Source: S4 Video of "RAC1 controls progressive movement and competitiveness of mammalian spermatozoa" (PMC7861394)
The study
The authors treat mouse and bull sperm with drugs that block activation of the small GTPase RAC1, compare sperm from mice with and without the t-haplotype, and measure swimming by computer assisted sperm analysis (CASA).

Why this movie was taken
It is the highest-dose example in a wild-type series (control, 5, 25 and 50 μM). Sperm from the cauda epididymis of wild-type (+/+, C57BL/6J) mice were incubated 30 min with 50 μM of the RAC1 inhibitor NSC23766 in a capacitating medium, at 37°C. Single panel, dark-field, 4x objective, 100 μm deep chamber; no fluorescent marker. CASA tracks of the heads are overlaid: blue (looks cyan here) = progressive (straightness above 50% and average path velocity above 50 μm/s); green = motile but less progressive; red = immotile; yellow = late tracks, begun after the first 10 frames and excluded. White/grey tracks and the blue frame are not explained. Methods give 90 frames at 60 Hz (1.5 s). No clock or scale bar.

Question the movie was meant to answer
How do wild-type sperm swim after this treatment, and what are the shapes of their tracks?

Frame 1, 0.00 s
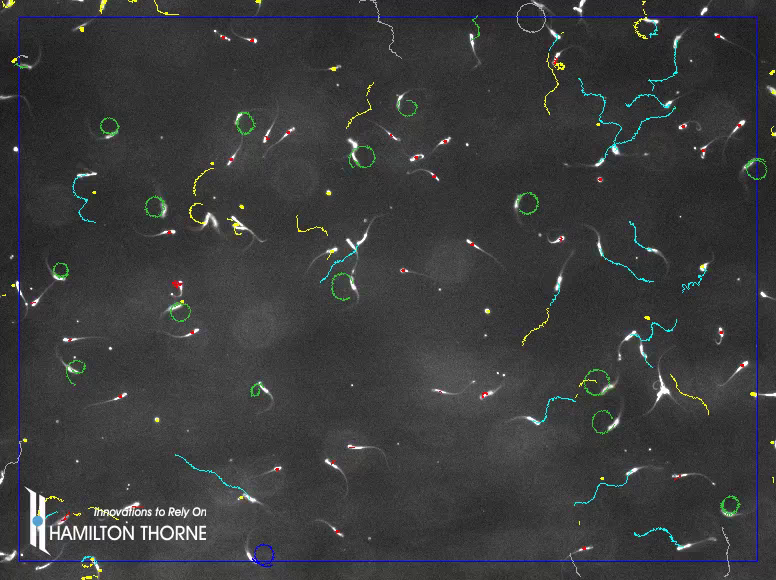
Each mouse sperm is a self-propelled cell: a head carrying the DNA, a midpiece packed with mitochondria, and a long flagellum in which dynein motors slide microtubules to make bends. From other work, cAMP/PKA and calcium signalling tune this beat. A path stays fairly straight when bends to either side balance, or when a cell with a one-sided beat keeps rolling about its long axis; mouse sperm that do not roll swim in circles [PMC4354980]. RAC1 is a GTPase switched on when exchange factors load it with GTP. NSC23766 blocks that loading, so the experiment asks whether steering and progression need properly regulated RAC1.

The cells have already had 30 min of drug, and the population is split. Many sperm are scored immotile, their heads marked by little more than a point. Others progress along bent or wavy paths. About fifteen less progressive cells trace tight, nearly closed circles only about half a sperm length across, so these flagella generate force but gain almost no distance. Complete tracks are present at time zero, with many heads at one end, so they show the whole recording rather than past movement.

Circling probably reflects a one-sided beat in cells that are not rolling, although a sperm tethered to the glass could pivot similarly. Several sperm are also joined in a star-shaped clump. Without the control here, the drug's contribution cannot be judged from this frame.

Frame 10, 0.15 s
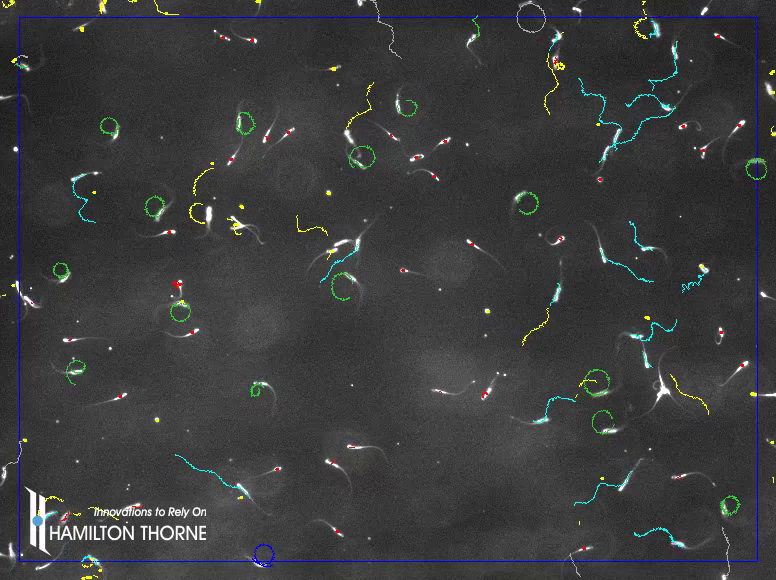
The circling sperm are actively swimming along their arcs. In 0.15 s most have turned through about a tenth of a circle, and the fastest nearly a fifth, a pace that would close about one loop, or somewhat more, in the 1.5 s recording. Their heads ride the rim and their bodies turn with the path, with tails trailing behind. That weakens the idea of pivoting on a tethered head, though a tail held to the glass remains possible. Dynein is probably still powering a beat whose average curvature favours one side. Some cells turn clockwise and others counterclockwise, so a shared fluid flow is unlikely to drive them.

Progressive sperm advance only a short way along their tracks while the head and midpiece swing from side to side, as expected when successive flagellar bends alternate.

Most sperm scored immotile keep both position and tail shape, suggesting a silent flagellum. At least one rocks nearly in place, so this score need not mean paralysis. Whether RAC1 inhibition caused either state still requires the control.

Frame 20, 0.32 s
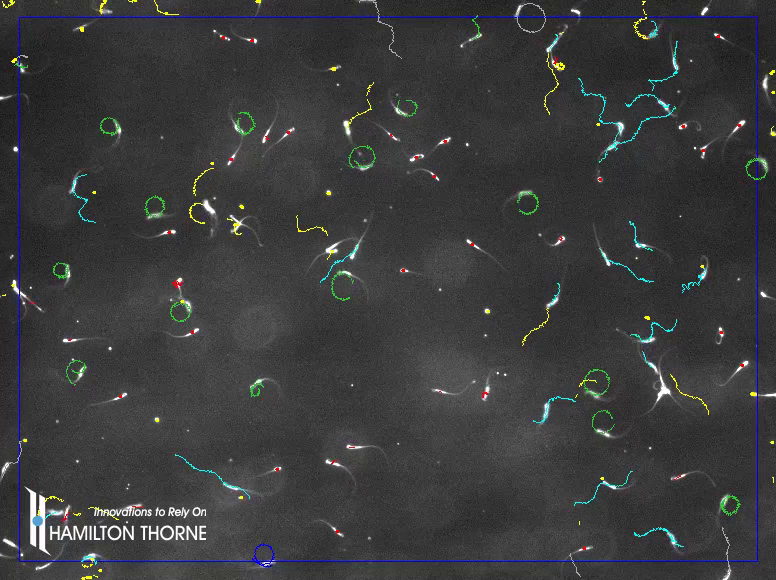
The circling sperm hold their course: each followed cell keeps turning in its own direction and covers roughly another tenth of a turn, in the fastest about a fifth, with the head still on the rim. A turn that never reverses fits a lasting imbalance in the flagellar beat, probably because dynein-driven sliding bends the tail more strongly to one side in a cell that is not rolling over.

Progressive sperm also turn sharply, but their paths then bend back. In two of them, one near the left edge of the analysed area and one beside the circling pair near the clump, the head and midpiece swing through a large angle, rounding a corner of a zigzag path. Opposite turns offset each other here, preserving net advance. The beat may change its favoured side, or the cell may roll over, which swaps the direction of the same bias; in mouse sperm, occasional rolling gives just such abrupt changes of path [PMC4354980].

Capacitating medium offers an alternative to drug action, since hyperactivated mouse sperm also beat with large, asymmetric bends, and house-mouse sperm in such medium already swim less linearly by 30 min [PMC8773617]. Most immotile cells are unchanged, though a few still rock or pivot almost in place, so their motors are probably active.

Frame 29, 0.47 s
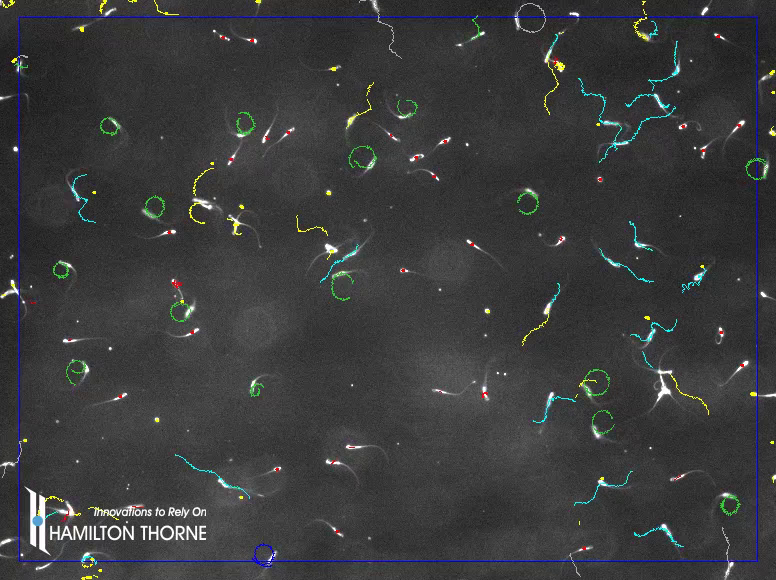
A progressive sperm reaches the star-shaped clump. Its head and midpiece meet the clump's upper arm, then turn to lie across its tip. Sperm can stick head to head, but a late track starting beside this cell suggests it will swim off, so the contact is probably a brief collision or a pass at another depth. The change of track here probably reflects a tracking break rather than altered motility, so one swimmer can carry two tracks.

Just above, another progressive sperm swings its front end from nearly level to steep, rounding a corner of its zigzag. The swimmer near the circling pair advances to its next corner. Such steps need a turning bias that lasts for a while and then reverses, either because dynein activity shifts to the other side of the axoneme or because the whole cell rolls over; the track alone cannot tell which.

The circling sperm keep their handedness, including the pair beside the clump, which fits a persistent asymmetric beat. Most immotile cells remain still. The same treatment thus contains both swimming modes, but their link to RAC1 needs the control.

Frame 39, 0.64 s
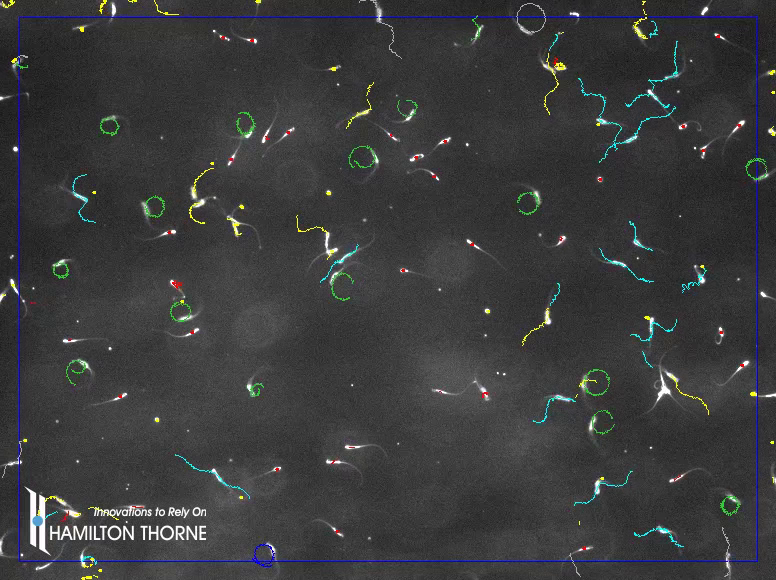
The progressive sperm that met the star-shaped clump leaves it. Its head and midpiece swing from lying across the arm's tip to pointing away along the late track, so this was a brief contact or a pass at another depth, and its motor kept working. A swimmer to the left of it likewise moves from a progressive track onto a late one, confirming that a track break need not mean a change in motility.

In the left half of the field, two sperm that had been moving with their heads side by side part company. One curves counterclockwise into a tight loop and the other clockwise onto a wider arc, so neighbours in the same drug can turn in opposite directions. They may have been loosely stuck head to head, or only overlapping.

The sperm approaching the circling pair turns its front end from steep to nearly level, then advances. Circling cells keep their handedness, each covering roughly another eighth of a turn.

A second sperm scored immotile, left of the pair, is pivoting steadily: since the start its midpiece and tail have swung through about a quarter turn, always counterclockwise, over a head that barely moves. Its flagellum is probably active while the head is stuck. Other work calls this tethered spinning and ties its direction to the beat's one-sided bias [PMC4354980].

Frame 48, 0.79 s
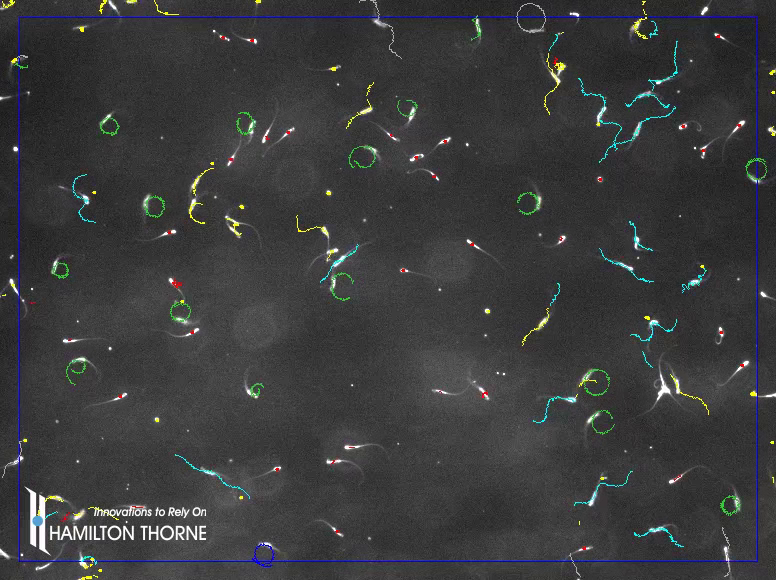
Opposite turns now show within one cell, the best evidence so far that progressive sperm offset their own turns. The sperm just above the clump swings its front end from steep to nearly level, with its tail trailing below. Earlier it went from level to steep, so it has now turned one way and then the other. Either dynein-driven sliding dominated first on one side of the axoneme and then on the other, or the cell rolled over with the same bias; both would give a stepped path with net advance. The swimmer to its upper right also tips from steep to nearly level.

The circling sperm show no such reversal. Both cells of the pair keep moving clockwise, and two near the left edge keep moving counterclockwise. This points to a bend bias that persists over many beats without a roll to reverse it.

The sperm that left the clump moves a little farther away. The swimmer approaching the pair advances with its front end level. Most immotile cells are unchanged. Whether the drug produced the one-sided cells remains untested here.

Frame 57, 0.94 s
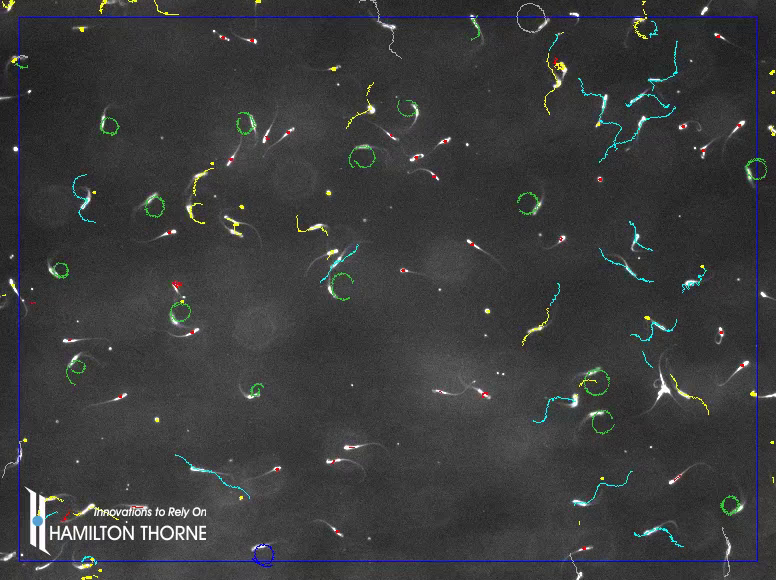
The sperm beside the circling pair now makes the opposite turn that its zigzag course required. It had turned from steep to nearly level. Now its front end swings back to steep, with the head starting up the late track that leads toward the upper circling cell. A second progressive sperm thus shows paired, opposing turns, so its turning bias can reverse, by a change in the beat or by a roll, while the cell keeps a net course.

Below the pair, another swimmer swings from steep to level as it nears the end of its track. The sperm that left the clump moves on while turning less steep, so its propulsion survived the encounter.

Both paired circling cells continue clockwise to the tops of their rings, still without a reversal. Because opposing turns and one-sided turning coexist in the same drug and medium, cells probably differ in how lopsided their beat is or in how readily they roll. Differences in RAC1 activity or in capacitation state could contribute, but this movie cannot separate them.

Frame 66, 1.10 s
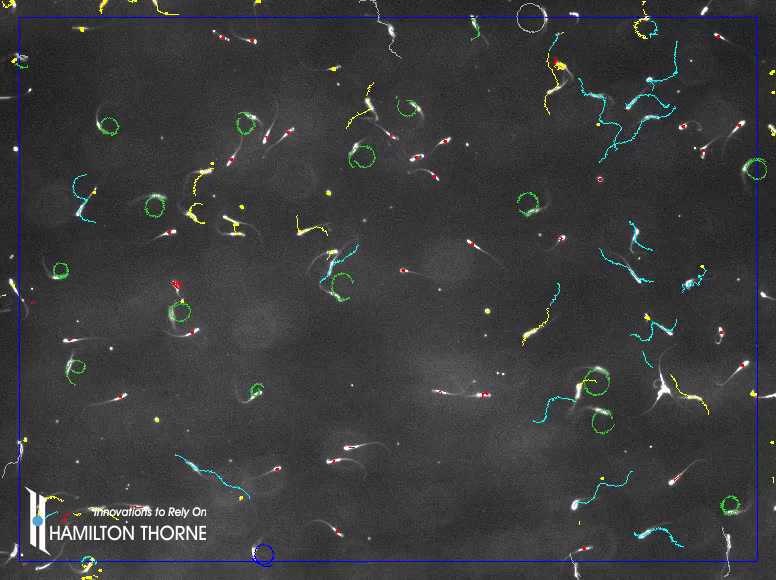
Progressive sperm are still countering one turn with another, and a third cell now shows both. The swimmer below the circling pair, whose front end had swung from steep to level, swings back to steep at the end of its track while its head gains little distance. Its head also brightens about threefold as it turns. A flat mouse head scatters light differently as it tips, and in other work the head is brightest while it rolls over [PMC4354980], so this corner is probably a roll that reverses the direction of an unchanged bias.

The sperm beside the pair advances up its late track without a new turn, and the one that left the clump levels out as it swims on.

Circling cells only extend their arcs. The pair passes clockwise over the tops of its rings, while a cell near the left edge runs counterclockwise from the side of its ring to the bottom. Followed for 1.1 s, probably several beats or more, these cells show a sustained one-sided bias.

Left of the pair, the sperm scored immotile keeps pivoting the same way over a nearly fixed head and has now turned through about 150 degrees. A rotation that never reverses suggests the same kind of one-sided beat, acting on a tethered cell. Most other immotile cells remain still.

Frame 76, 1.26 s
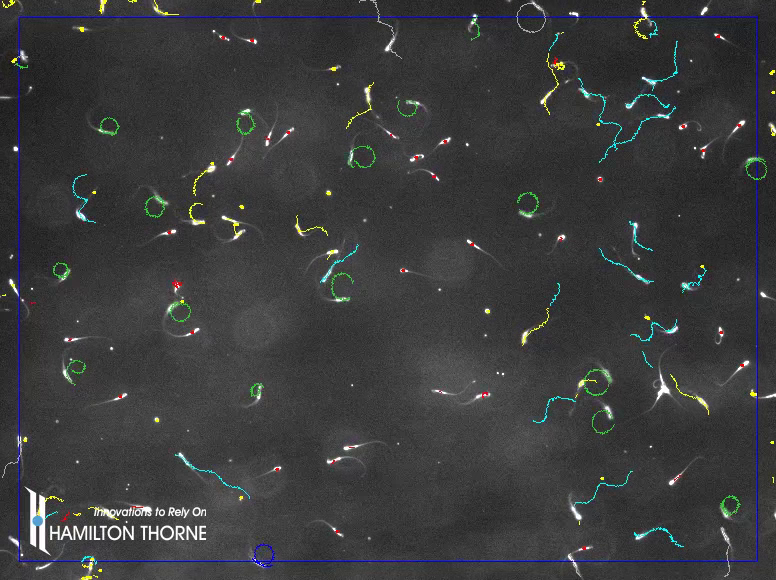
A circling sperm breaks out of its ring. Near the top of the analysed area, a cell that had gone clockwise through most of a loop swings abruptly the other way at about 1.17 s and heads outward, its head brightening strongly as it turns. Circling is therefore not fixed in every cell. A sudden reversal with a flash from the flat head fits a roll that flips the direction of the same one-sided beat, although a tilt or change of depth could also brighten it.

The cell that left the clump first stays level, then swings steep again as its head nears the track's end, with no sign that the encounter damaged its beat. The swimmer beside the circling pair ends its steep climb and tips toward level, a further opposing turn.

The swimmer below the pair instead extends its last turn. Its front end goes past vertical and its head drops beyond the drawn track, so one-sided turning can outlast a single corner even in a cell scored progressive.

The pair still curves clockwise and a cell near the left edge counterclockwise, with no reversal. Left of the pair, the sperm scored immotile goes on pivoting counterclockwise over a nearly fixed head, which further supports a working motor there.

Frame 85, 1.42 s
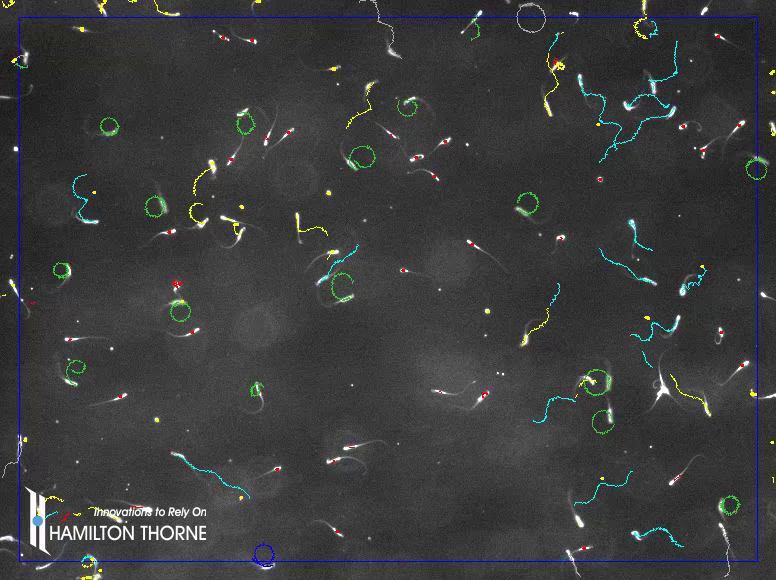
The sperm just above the clump completes a third corner: its front end, last level, swings to steep as the head reaches the end of its track. Having already gone level to steep and back, it repeats its opposing turns, so its zigzag is probably a sustained alternation in turning bias, with corners about 0.4 to 0.5 s apart. The swimmer beside the pair arches over to level inside the upper circling cell's ring, completing the turn it had begun. The swimmer below the pair stops turning and advances roughly straight, so its overextended bend was temporary and not the start of circling.

One of the two sperm that had separated in the left half of the field now reverses its clockwise arc. It turns sharply counterclockwise with a bright, foreshortened head, again as a roll would look.

The pair instead slides clockwise down the right sides of its rings, and two cells near the left edge continue counterclockwise, one of them on a wider arc outside its first loop. After 1.4 s, the followed circling cells have completed between about three-quarters of a loop and one and a third loops without reversing, which supports a lasting bias.

The same treated population thus ends with straight-going, zigzagging, circling and still cells. How much of this variation comes from RAC1 inhibition needs the control and lower doses.

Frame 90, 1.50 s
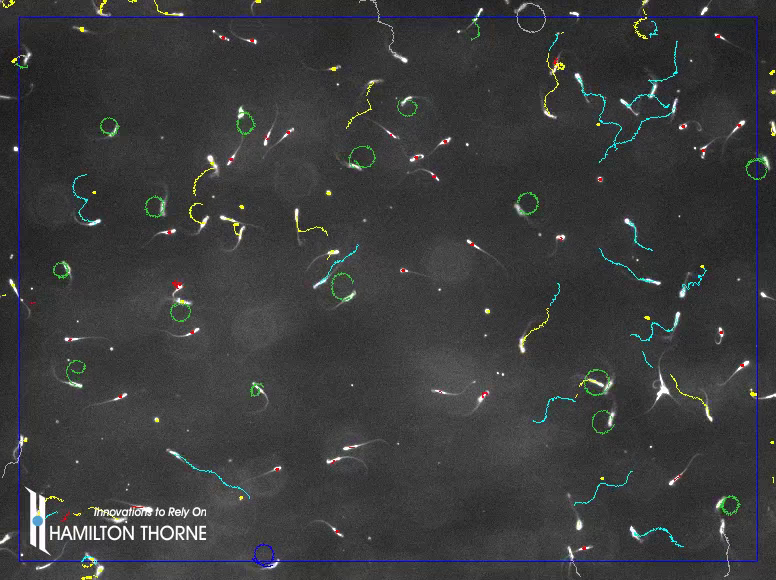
The recording ends with every swimming mode still in place, and the last 0.08 s adds little net movement. A circling sperm at the right edge of the analysed area turns clockwise from the top of its ring onto the side, and the pair edges farther the same way, so the one-sided bias lasts to the end. A late-tracked swimmer near the top bends its front end from steep toward level, while the sperm above the clump advances without a new corner.

Inside the upper ring of the pair, the swimmer's midpiece rocks back and forth within hundredths of a second, probably individual flagellar beats, although 60 Hz barely resolves them. This rocking is far faster than the corners of the zigzag tracks, so a corner probably spans several beats and is not one of them.

At this dose, then, wild-type sperm can still generate thrust, but many circle with almost no net progress. That could reflect disturbed RAC1-dependent control of beat symmetry, or a failure to roll, yet only the control and dose series can show that it depends on the drug.

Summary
Mouse sperm swim by dynein-driven bending of the flagellum. A path keeps its direction when bends to opposite sides balance, or when a cell with a one-sided beat keeps rolling over; without rolling, such a cell circles [PMC4354980]. After 30 min in 50 μM NSC23766 these cells behaved in several ways. From 0.00 to 1.50 s, fifteen followed circling sperm kept one turning direction and completed about 0.8 to 1.4 loops, including the pair beside the clump. Their travel round the rim means their motors worked while the net beat stayed biased to one side. Progressive sperm countered their turns: the cell above the clump rounded corners at 0.47, 0.79 and 1.42 s, giving a stepped path. One swimmer met the clump at 0.47 s and left by 0.64 s, still propelling itself. Another over-turned at 1.26 s, then swam roughly straight. A further circling cell, near the top of the field, broke out of its ring at about 1.17 s with an abrupt counter-turn. Many sperm stayed still throughout, but a few scored immotile rocked or pivoted over nearly fixed heads.

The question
The movie answers the descriptive question clearly for this dose. About fifteen motile sperm swim in tight, nearly closed circles about half a sperm length across, with little net progress. A broadly similar number progress, mostly along zigzag or curved tracks, with a few straighter ones, and many are immotile. The 0.00 s frame shows track shapes; 0.47, 0.79, 1.26 and 1.50 s show heads going round the rings, making passive drift or pivoting on a fixed head unlikely. The companion movies support a drug effect: I see no such rings in the control, one wider ring at 5 μM, about six tight rings at 25 μM and about fifteen here. Progressive tracks here also span only about 60% of the control's extent. As all had 30 min in the same protocol, capacitation or the glass surface alone is an unlikely cause. Each dose is one example field, however, and this single-drug series cannot show that RAC1, rather than an off-target effect, is responsible. It also cannot say whether the drug makes the beat more lopsided or stops cells rolling.

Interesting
1. Circling cells turn both ways, seven clockwise and eight counterclockwise. In other work, mouse sperm with the same beat bias circle in opposite directions depending on which flat face of the head is up [PMC4354980]. I am confident of the mixture; that head orientation explains it here is likely but unseen. High-magnification imaging of the hooked head and the beat, in chambers of different depth, would test it.

2. One sperm scored immotile, left of the pair, pivoted steadily through about 200 degrees, always counterclockwise, over a nearly fixed head. It resembles the tethered spinning described for mouse sperm, so the immotile score can hide a working and probably one-sided beat. I am sure of the rotation, less of the attachment. Non-stick coatings and faster flagellar imaging would test it.

3. Circling could be a failure to roll as much as a change in the beat. Some abrupt counter-turns came with a sudden brightening of the flat head (the swimmer below the pair near 1.1 s, the cell leaving its ring near 1.17 s), as expected if the cell rolls over. This is tentative, because tilt or depth also changes brightness. High-speed imaging of head orientation with and without the drug, then staining the same cells for active RAC1, would separate the two.

